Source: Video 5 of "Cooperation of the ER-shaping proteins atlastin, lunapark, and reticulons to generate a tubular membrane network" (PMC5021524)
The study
The authors use Xenopus laevis egg extracts and human U2OS cells to ask how the membrane-fusing GTPase atlastin, the reticulons and lunapark affect the shape of the endoplasmic reticulum (ER). In the extract system, an ER network can be assembled in vitro from isolated membranes.

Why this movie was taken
It looks at early time points of an in vitro assembly reaction. There are no cells. Light membranes from Xenopus eggs, pre-labelled with the lipophilic fluorescent dye DiIC18, were mixed with buffer and an energy-regenerating system and imaged immediately on a spinning-disk confocal microscope. No inhibitor or added protein is mentioned. Single grey panel; bright signal is dye-labelled membrane. Scale bar 5 µm. Yellow arrows appear in the first frame; the caption does not explain them. The caption gives 0.2 s intervals for 5 s, shown at 5 frames per second, but the file has 96 frames, more than this predicts, so the real time span is unsure. It is also unsure whether the file is one continuous recording.

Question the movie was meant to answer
What do the membrane structures look like early in the reaction, and how, if at all, do they change over seconds?

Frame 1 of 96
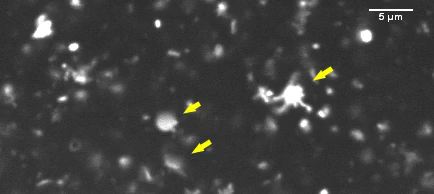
The membranes are at an early stage of rebuilding an ER, still as separate pieces with no continuous network in this field. The light membranes are ER-rich fragments of egg membrane, and DiIC18 sits in their lipid bilayer, so the signal reports membrane whatever proteins it carries. From other work, atlastin uses GTP to tether and fuse ER membranes, reticulons favour highly curved membrane, including tubules and, in Xenopus egg extract, the edges of flattening membranes (PMC2048824), and lunapark concentrates at three-way junctions. The energy mix should sustain nucleotide supply for fusion. With no cells here, any shaping must come from the membranes and what was added with them; motors pulling along microtubules are an unlikely driver, though the frame cannot exclude them.

Most membrane is in submicron dots and short rods, probably vesicles, small clusters or tubule fragments. A few bodies are far larger. One arrowed body, about 2.5 µm across, is filled rather than ring-like, as expected of a small sheet seen face-on, though a packed vesicle cluster or the cap of a large vesicle could look similar. Another is fainter and irregular. The third sends several short arms from a bright core, probably tubules continuous with a membrane reservoir. Such bodies could have grown by fusion or clustering, or could be large pieces of egg ER that survived isolation; one frame cannot tell. The coming frames should test whether they are stable or change shape within seconds.

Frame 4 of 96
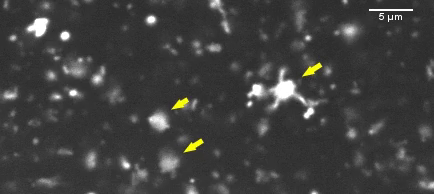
The star-shaped body touches membrane beside it, while the two filled bodies change outline but stay whole. Its lower arm, free at first, reaches a nearby bright vesicle or cluster. Then a fork appears at the contact, with a thin branch leading away and a second bright particle now against the first. Atlastin-mediated tethering and fusion could build such a junction, but simple sticking or overlap in depth would look the same, and since all the membrane carries dye, dye mixing cannot decide it. The other arms swing and change apparent length around a persistent core, as flexible tubules would under thermal motion, partly by tilting through the focal plane.

The upper filled body goes from round to lopsided to angular. The lower one opens from a narrow, slanted streak into a broad patch with pointed corners within two frames. This fits small sheets tumbling or undulating, and is less like rigid spherical vesicles. The arrows follow all three bodies, which share a drift, so that displacement is probably flow. Loose fragments mostly diffuse in and out of focus.

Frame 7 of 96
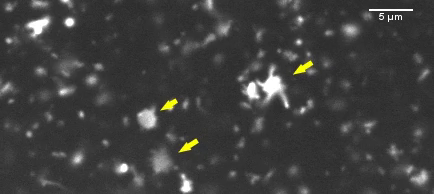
The star-shaped body loses the junction it seemed to have made, so that contact was probably loose sticking or overlap in depth rather than completed fusion. Its lower arm is already clear of the forked membrane one frame later and ends as a free, straight rod, while the particles it touched separate and dim. Breakage of a real link cannot be excluded. On the other side, a thin bridge to the bright neighbour appears, blurs, then gives way to a gap, yet the two stay close as they drift, so they may be tethered outside the focal plane.

The upper filled body now shows straight edges and a short spike at one corner; the lower one is briefly star-like, then blunter. Membrane drawn out at corners fits small sheets with tubules at their edges, which reticulons could stabilise, though tumbling could also expose these points. All three bodies persist, so their outlines are flexible but not disintegrating.

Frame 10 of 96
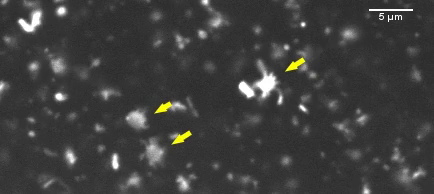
The upper filled body behaves like a thin, flexible sheet that bends and tilts. Its corner spike broadens, then it shows only a bright curved rim with one side missing, and a frame later it is filled again with a bright point at one corner. Membrane seen edge-on packs more dye into the light path, so a curled or tilted sheet would give such a rim; a packed vesicle cluster would be less likely to, though an open cup of membrane remains possible. The lower body carries several short points around its edge in the last two frames, strengthening the case for tubules at sheet margins.

The star's lower arm bends along its length, then appears shorter and partly separated from the core, while its upper arm nearly vanishes and returns. That speed suggests tubules swinging through focus rather than retracting and regrowing. The link to the bright neighbour reappears, then opens again as the neighbour becomes rod-like, so proximity persists but stable fusion remains unproven.

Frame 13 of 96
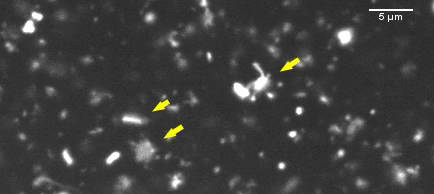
The upper filled body now shows itself to be a thin sheet, turning from face-on to edge-on. It is still broad and lopsided one frame before, then becomes a narrow, brighter bar about as long as its earlier width, with fainter membrane at its ends that may be edge tubules. Rotation packs the dye of the same membrane into a shorter width, so no membrane need be lost. A sphere or a round vesicle cluster would not look like this; rapid collapse into a tubule is possible but less likely, given the preserved length. Some bright rods I called tubule fragments could therefore also be small sheets seen edge-on.

The lower body stays face-on, with short points around its margin. The star's upper arm bends but remains attached to the core, while its lower arm shortens to bright spots, probably tubules tilting end-on. Its neighbour stays close, with intermittent bridging, so fusion remains unproven.

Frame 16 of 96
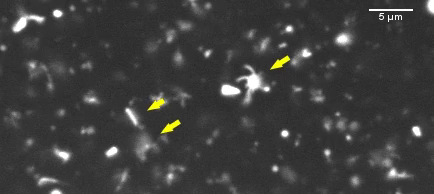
The star-shaped body now shows itself as a membrane reservoir carrying at least four tubules, with no sign that any of them has fused with a neighbour. Its upper arm curls into a hook, straightens and curves again while staying rooted in the core, and a second curved arm appears beside it in the last frame. That sudden appearance fits a tubule swinging into focus better than new growth. The side arm and its bright tip, separate at first, now look continuous, and the lower arm lengthens. The large neighbour touches the core, then stays clear of it for two frames, which favours proximity or loose tethering over fusion.

The upper filled body remains a narrow bar of similar length while its orientation swings back and forth. A sheet held edge-on could do this, but four frames without broadening keep a rod-like collapse possible; a return to face-on would settle it. The lower body becomes fainter and uneven, probably tilting or leaving focus.

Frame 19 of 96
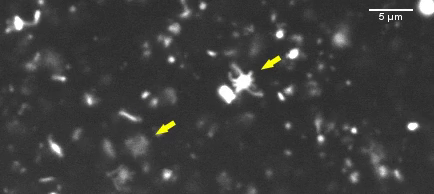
The lower filled body grows dimmer but keeps its breadth, ending as a faint, fairly even patch about 2.5-3 µm across. It seems to be leaving focus or turning fully face-on rather than breaking up. A brighter streak crosses it one frame after the start and is gone by the end, as a fold or raised edge in a thin sheet would, although a tubule lying over it could look the same.

The upper body stays a narrow bar, now slightly bent and swung to a shallower angle. At about 3 µm it roughly matches the lower body's width, as expected of an edge-on sheet, but without a return to face-on a rod or tubule remains possible.

The star's side arm, first a bright tip beside the core, becomes a continuous curved tubule within two frames, so that tip was probably its upturned end. Its lower arm drops from view while a short stub appears on the opposite side, again favouring reorientation over growth. The neighbour turns and touches the core; fusion remains unproven.

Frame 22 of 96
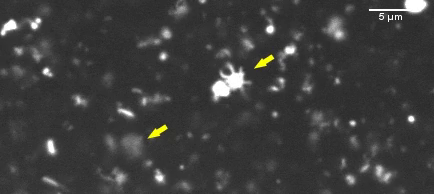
The star-shaped body carries more tubules than one focal slice usually shows: at least five arms radiate from its core in the middle of this interval, with shorter bumps along its lower side. A right-hand arm appears within one frame and stays, while the long lower arm is clear and then fades to a blur. This again favours flexible tubules swinging through focus over growth and retraction. Two upper arms now curve toward each other and nearly enclose a gap. Atlastin could fuse such neighbouring tubules into a loop, but their tips remain apart here.

The bright neighbour is separated from the core by a narrow gap, then presses broadly against it. Both outlines remain recognisable, so this is contact, with fusion unproven.

The lower body dims and recovers as an even, rounded patch, consistent with a tilting sheet. The narrow bar becomes straighter and somewhat shorter but does not broaden, so whether it is a sheet or a rod stays open.

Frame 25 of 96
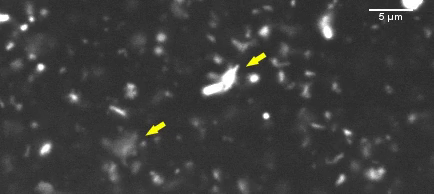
The star-shaped body now looks like a small sheet with tubules running out from its edge, and it appears to turn from face-on to edge-on. Its broad core, ringed by many short arms a frame after the start, narrows by the end to a spindle with one pointed tip, and most arms vanish or blur together. Retraction of so many tubules at once is less likely than rotation, which would line them up or move them out of focus.

The bright neighbour changes from round to oval to a slightly curved, then straight rod, which also fits a disc tipping on edge. It joins the core broadly in the last two frames, but a faint seam remains, so fusion is still unproven.

The lower body spreads to nearly 4 µm, with pointed margins, as a separate fragment beside it becomes indistinguishable from it. The fragment may have fused, but overlap or an unfolding sheet could look the same. The narrow bar still does not broaden.

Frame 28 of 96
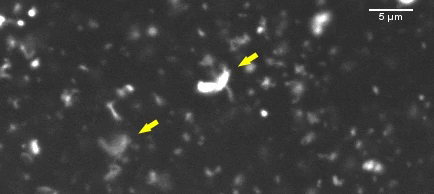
The star-shaped body and its neighbour now move as a linked pair, the strongest sign of attachment so far. They lie side by side, then end to end with a notch between them, and finally form a bent, L-shaped body with no visible seam. The angle between them changes while they stay joined, as expected of two flexible membranes tethered or fused at one point. Atlastin could make such a link, but the saturated signal could hide a gap, so fusion is still unproven. A thin tail appears near the bend within one frame, probably a tubule swinging into focus.

The narrow bar curves, straightens and turns more upright, with slightly flared ends. It bends too readily for a rigid rod, yet an edge-on sheet or a tubule could do this.

The lower body shifts from a broad patch to a V with brighter arms. One arm lies where the separate fragment joined its outline, and no gap has reopened there, so fragment and sheet may be tethered or fused. A single thin sheet curling or tilting could give the same shape. The membrane beneath it stays distinct, giving no support for fusion there.

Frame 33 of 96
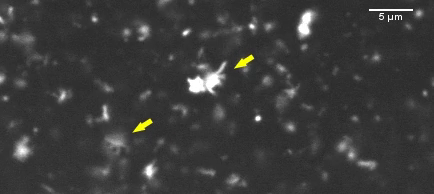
The star-shaped body has reopened, which supports the earlier reading that its tubules were hidden by rotation rather than retracted. It stays a narrow spindle for most of the interval, with a tubule at each end in the middle frames, then ends as a broader core with several short arms and one long upper arm. Rapid regrowth of them all is possible but less likely than a small sheet turning back toward face-on.

The neighbour changes from a rod to a rounded, then angular body with short points, so it too is probably a small sheet with tubules at its edge. The pair remains close while their angle changes, but a dark seam reappears between them at the end. This favours tethering or a narrow link over completed merger.

An upper tubule curves toward fainter membrane and nearly closes a loop, then straightens within a frame, so no lasting junction formed. The lower body goes from V to compact patch to a faint, streaked shape. The arm that arose where the fragment joined shortens into the patch and no separate fragment reappears, making this the best candidate for fusion so far, although the fragment could simply have left focus behind the sheet. The narrow bar still does not broaden.

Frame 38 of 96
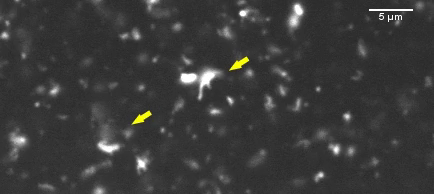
The narrow bar at last begins to open out: over two frames it dims and widens into a faint patch, is briefly a tapered streak, then becomes a patch again. A thin sheet turning back from edge-on, and partly out of focus, would do this; a rod would not broaden. This supports reading it as the upper filled body edge-on.

A dim lobe grows beneath the lower body, and within one frame a bright crescent about 2.5 µm long, cupped toward the patch, lies in its place. Such sudden, lasting brightness fits existing membrane turning along the light path, or drifting into focus, better than new membrane being made. It could be a curled part of the lower sheet, but a dark line separates the two when the crescent first appears, so a second body lying close by is equally possible. The crescent persists as the patch fades.

The star's long upper tubule bends and is lost in a blur of faint arms, while a lower one lengthens over three frames to about 2 µm, rooted in the core. Reorientation still explains this best, though real extension is possible. Its neighbour narrows again from angular to rod-like, as a tipping sheet would. A narrow gap between them shows in the last three frames, which further weakens completed merger and leaves tethering or simple proximity.

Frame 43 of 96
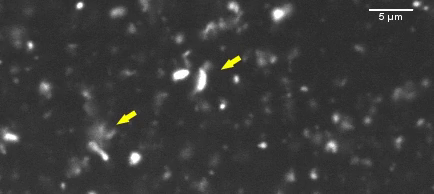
The star-shaped body and its neighbour now turn independently, so any tight link formed earlier has opened. The gap between them widens from almost nothing to more than 1 µm, and the neighbour rocks from flat to steep and back while the star narrows to a slender bar. They may share a thin out-of-focus tether, but completed fusion now looks unlikely. The star loses its lower tubule within a frame or two as the core narrows, then keeps only a thin upper tip before thickening again. This again fits a sheet tipping edge-on and hiding its tubules.

The former narrow bar is still present as a dim patch above the lower body. It sharpens into a narrow, brighter streak for one frame and then broadens again, as a thin sheet tilting through edge-on would.

The crescent beside the lower body brightens and cups for three frames, then thins, dims and straightens into a slanted rod as the patch regains brightness. A curled sheet edge tilting or partly unrolling would do this, and so would a separate bent tubule. Faint membrane fills the crescent's hollow and meets one end, and both parts drift together, so they may be joined, but the frames do not show whether they are one membrane or two.

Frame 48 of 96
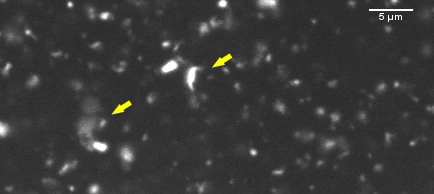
The bright membrane beside the lower body now behaves less like a curled sheet edge. Within one frame the slanted rod fades to a faint stem with a compact round spot at its tip; the spot stays round for another frame, then lengthens into a short, thick bar. An edge-on sheet should still appear as a line, so a tubule turning end-on, or a separate compact body such as a vesicle cluster, fits better. The lower patch persists and its lower margin curves toward the bar. They may be joined, but fusion is unproven.

The dim patch that was the narrow bar drifts against the top of the lower body, so the two now look like one membrane with an upper lobe. Its continuous path says that these are two sheets overlapping or touching, although a link between them cannot be excluded.

The star-shaped body kinks, straightens into a spindle about 4 µm long with a thin upper tubule, then shortens as that tip bends sideways. This fits a flexible sheet edge-on with tubules at its ends, rather than real growth and retraction. The gap to its neighbour persists as both keep turning, further weakening completed fusion.

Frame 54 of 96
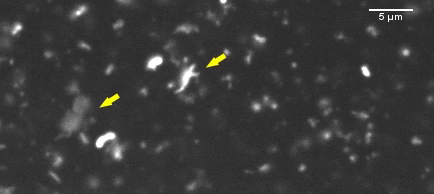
The bright membrane beside the lower body is now best read as a separate, flexible piece rather than that body's curled edge. It bends one way, then the other, straightens and curls into a bean shape, staying bright throughout, while a clear gap opens between it and the faint patch, spanned only by small fragments. A thin disc seen edge-on or a thick tubule could flex like this; the earlier round spot favours a tubule.

The lower and upper sheets overlap so closely that they look like one patch more than 4 µm long. By the end a faint groove divides it into two lobes, as expected of two thin sheets lying side by side or partly over one another. Whether they share a membrane link cannot be seen.

The star-shaped body regains short spikes along one side, then ends with several upper arms and a curved lower tail, again fitting edge tubules turning into focus. A bright bead at its lower tip is separate one frame later, so it was probably a passing vesicle. A faint strand spans the gap to its neighbour in most of these frames and is gone in the last, when the gap has reached about 2.5 µm. It may be a thin tether that broke or left focus, or a passing fragment; completed fusion of the two bodies is very unlikely.

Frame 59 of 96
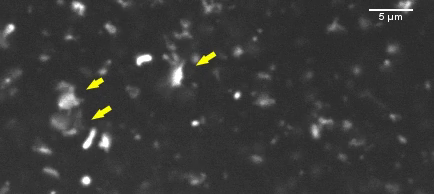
The upper filled body is face-on and in focus again, next to the lower body, so it is a thin sheet that passed through an edge-on phase. Within one frame the upper lobe brightens into an even, roughly round patch about 2 µm across while the lower stays faint, as expected of separate thin membranes at different depths or tilts. The returning arrow marks it too, and its unbroken path from the narrow bar supports the same identity. The sheets may still touch or share a narrow link. The upper sheet then sprouts short points, narrows and ends as a bright core with fainter curved membrane above it; tubules at its margin and a curling edge would explain this. The lower one becomes hollow-looking with brighter margins, so it may be curled into a cup, or holed.

The star-shaped body extends a straight lower tubule, which gives way to a diffuse haze beneath the core. That fits membrane tilting out of focus better than retraction. Its neighbour stays 2-3 µm away and keeps turning, and the flexible rod bends and straightens without joining the compact body beside it, so no lasting fusion is visible.

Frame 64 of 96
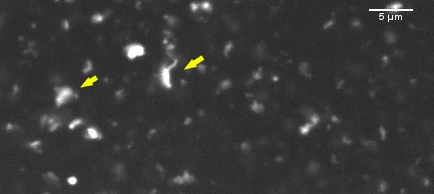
The upper of the two neighbouring sheets passes through a full tilt cycle, the clearest sign yet that these bodies are thin sheets. It goes from a broad patch with short points to a flattened oval, then to a bright bar about 2.5 µm long, and two frames later it is a broad, roughly triangular patch again. Collapse into a tubule would have to reverse just as fast, so rotation explains this better. A small fork stays at one end through the edge-on phase, probably tubules rooted in the sheet margin.

The star-shaped body narrows to a slim bar as its side spikes and surrounding haze disappear, while one or two thin upper tubules stay attached, bending and kinking. This again fits a sheet turning edge-on, with flexible tubules at its rim. The lower sheet becomes faint and patchy, through defocus or break-up. The star's neighbour broadens from bean-shaped to rounded but remains about 2 µm away, so no lasting fusion appears.

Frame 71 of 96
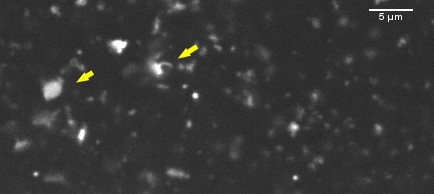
The star-shaped body tips again and shows how flexible its tubules are. Its slim bar becomes a compact core with haze around it within two frames, as a sheet turning out of edge-on would, with part of its membrane out of focus. One tubule, still rooted in the core, is briefly a straight rod, curls back almost to a loop a frame later, then reopens as a hook. That speed fits thermal bending and tilting, and the loop's brief appearance argues against a lasting fusion.

The upper of the two neighbouring sheets becomes an evenly filled patch about 2 µm across with short edge points, then an angular one, as expected face-on. The lower sheet draws into a narrow streak for three frames and then opens into a coherent patch with a short arm, so it too appears to pass through edge-on, and its earlier patchiness was probably tilt or defocus rather than break-up. The flexible rod shrinks to a round spot, then is hard to find, which favours a tubule turning end-on over an edge-on disc, unless the spot is a passing vesicle. The star's neighbour changes from square to spiky but stays separate.

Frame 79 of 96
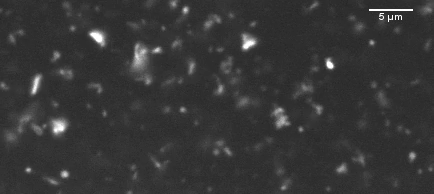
The upper of the two neighbouring sheets turns edge-on again, and this time its intermediate tilt is visible. It stays an evenly filled, square patch about 2 µm across with points at its corners, then one side brightens while the rest fades, and by the end it is a bright bar about 2.2 µm long. Its length matches its earlier width, as expected if a thin, rather flat sheet rotates and its dye stacks along the light path. Collapse into a tubule would not require that match.

The star-shaped body does the reverse: its compact core opens into a faint, angular patch 3-4 µm long, with thin tubules at its corners and a brighter margin. This supports a sheet with edge tubules, which reticulons could stabilise. A short bright bar beside the lower sheet also broadens into an angular patch, so it is probably a small sheet too.

Faint branched membrane briefly meets a corner of the upper sheet, then separates, and the star's neighbour stays apart: no lasting fusion is visible.

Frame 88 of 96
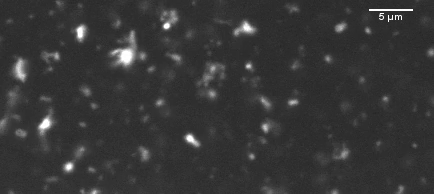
The larger bodies again expose and hide their edges as they rotate, with no visible sign of a lasting junction. The upper of the two neighbouring sheets completes another cycle: it stays a bright bar about 2-2.4 µm long, bowing slightly and flaring at one end, then broadens into a patch brighter along one edge. A thin, bendable sheet would do this.

The star-shaped body remains a hazy patch with one straight tubule swinging through focus. Within one frame its core then brightens sharply, and several arms appear, mostly along one side, plus a long upper tubule. Such abrupt, collective appearance fits a sheet margin carrying tubules as it tilts into focus, not simultaneous growth. The bright body nearest it goes from wedge to spiky patch to short bar.

The bright body beside the lower sheet gains a faint, straight tail that stays against it for several frames. This could be a tubule rooted in it, or a separate rod touching it. Smaller membranes look branched too: a faint fragment is briefly an open arch, then H-shaped, possibly tubules joined at a junction, and a lacy group of fragments stays together elsewhere. These could be small tubule networks or loosely tethered vesicles; fusion remains unproven.

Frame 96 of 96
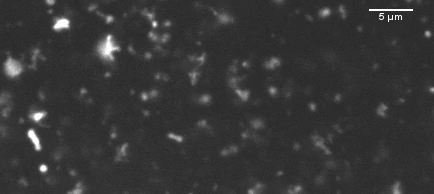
The membranes end the movie still as separate pieces, many of the larger ones small, tumbling sheets with flexible tubules at their edges, and no continuous ER has formed in this field. The star-shaped body loses its compact bright core within about two frames and spreads into a hazy, angular patch. Its upper tubule bends into a hook, and it ends as a smaller star with a bright ridge. A tilting sheet, perhaps folding, explains this better than repeated growth and retraction.

Its neighbour stays a bar for five frames, then opens into an angular patch about as wide as the bar was long, again as expected of an edge-on sheet turning face-on. The upper of the two neighbouring sheets settles as a patch about 2 µm across, and a thin strand at its margin repeatedly reaches toward a small branched fragment; this may be a tether or a tubule contact. A bright, compact spot remains round meanwhile, as a spherical vesicle would.

The faint tail of the bright body beside the lower sheet comes away as a separate rod with a gap of 0.5-1 µm, then brightens, probably entering focus. It was therefore probably a separate piece lying against that body, although fission of a real tubule is possible. The lacy group loosens into smaller branched pieces, favouring loose tethering over a fused network. Fusion may occur, but no lasting junction is visible.

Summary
Egg membranes rebuild an ER by fusing and by being shaped into sheets and tubules. In other work, atlastin drives the fusion, and reticulons favour tubules and, in Xenopus egg extract, the edges of flattening membranes (PMC2048824). This field shows membranes before a network has formed in it. The frames run on without repeats or cuts, but their number does not match the caption, so times are given as frames.

At frame 1 most membrane is in small, separate pieces, with a few bodies 2-4 µm across. The upper filled body turns from a broad patch into a bar by frame 13, opens into a dim patch from frame 34, drifts against the lower body, and is bright and face-on again at frame 55. It can be followed in between, so it is one sheet throughout. The star-shaped body repeatedly hides and exposes tubules rooted in its core (frames 16-33). It seems linked to its neighbour around frame 28, but a gap opens from frame 36 and exceeds 1 µm by frame 43. Sheets keep tilting through frames 59-96, and most pieces are still separate at the end. Thermal tumbling and flow probably explain most of the motion.

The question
Early in the reaction, the larger structures are mostly small, flexible sheets, several with short tubules at their edges, among many vesicles and fragments. Over seconds they drift, bend and rotate, so the same membrane looks like a patch, a bar or a star. Frames 10-13 and 60-88 show sheet rotation best: the upper sheet alternates between a patch about 2-2.5 µm across and a bar of about the same length but only about 0.6 µm thick. Frames 16, 22, 33 and 88 show the tubules. The movie answers the question partly. It supports sheet shape well, but one focal plane cannot fully separate tilting from real shape change or tubule growth. No proven fusion or network growth is visible; one fragment joins the lower body's outline at frames 23-32 and is not seen apart again, but it may have left focus. The companion movie of the same kind of reaction also shows a bright sheet with edge tubules, but beside it long, thin tubules, some meeting at junctions. So the lack of a network here may reflect the time or the field chosen. The uncertain timing prevents rates.

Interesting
1. Single sheets carry several tubules before a network exists in this field (frames 16, 22, 88). Sheet edges might be where a network starts, or these could be remnants of egg ER. I am fairly sure of the shape, unsure of its origin. Fast volume imaging from time zero, with reticulon antibodies or depletion, would test this.

2. Close contacts come apart, as in the star and its neighbour (frames 28-43) and the rod trailing from a bright body (frames 83-96). Tethering may be reversible and fusion rare at this stage, or they may only have overlapped in depth. With the yeast atlastin in liposomes, few tethered pairs fused and the rest stayed tethered (PMC5562884), so contacts that open this fast may not be firm atlastin tethers. My confidence is low to moderate. Two membrane pools with different dyes, with and without an atlastin inhibitor or GTP, would separate contact from mixing.

3. Face-on patches differ in brightness: the lower body is often faint, while the star's neighbour saturates even when broad (frames 31-35, 65-70). Bright bodies may contain stacked or folded membrane. Tilt and focus matter too, since the star itself fades to a haze in frames 74-85 and saturates again at frame 86. My confidence is low. Electron microscopy of the same early samples, or calibrated intensity in volume stacks, would test this.

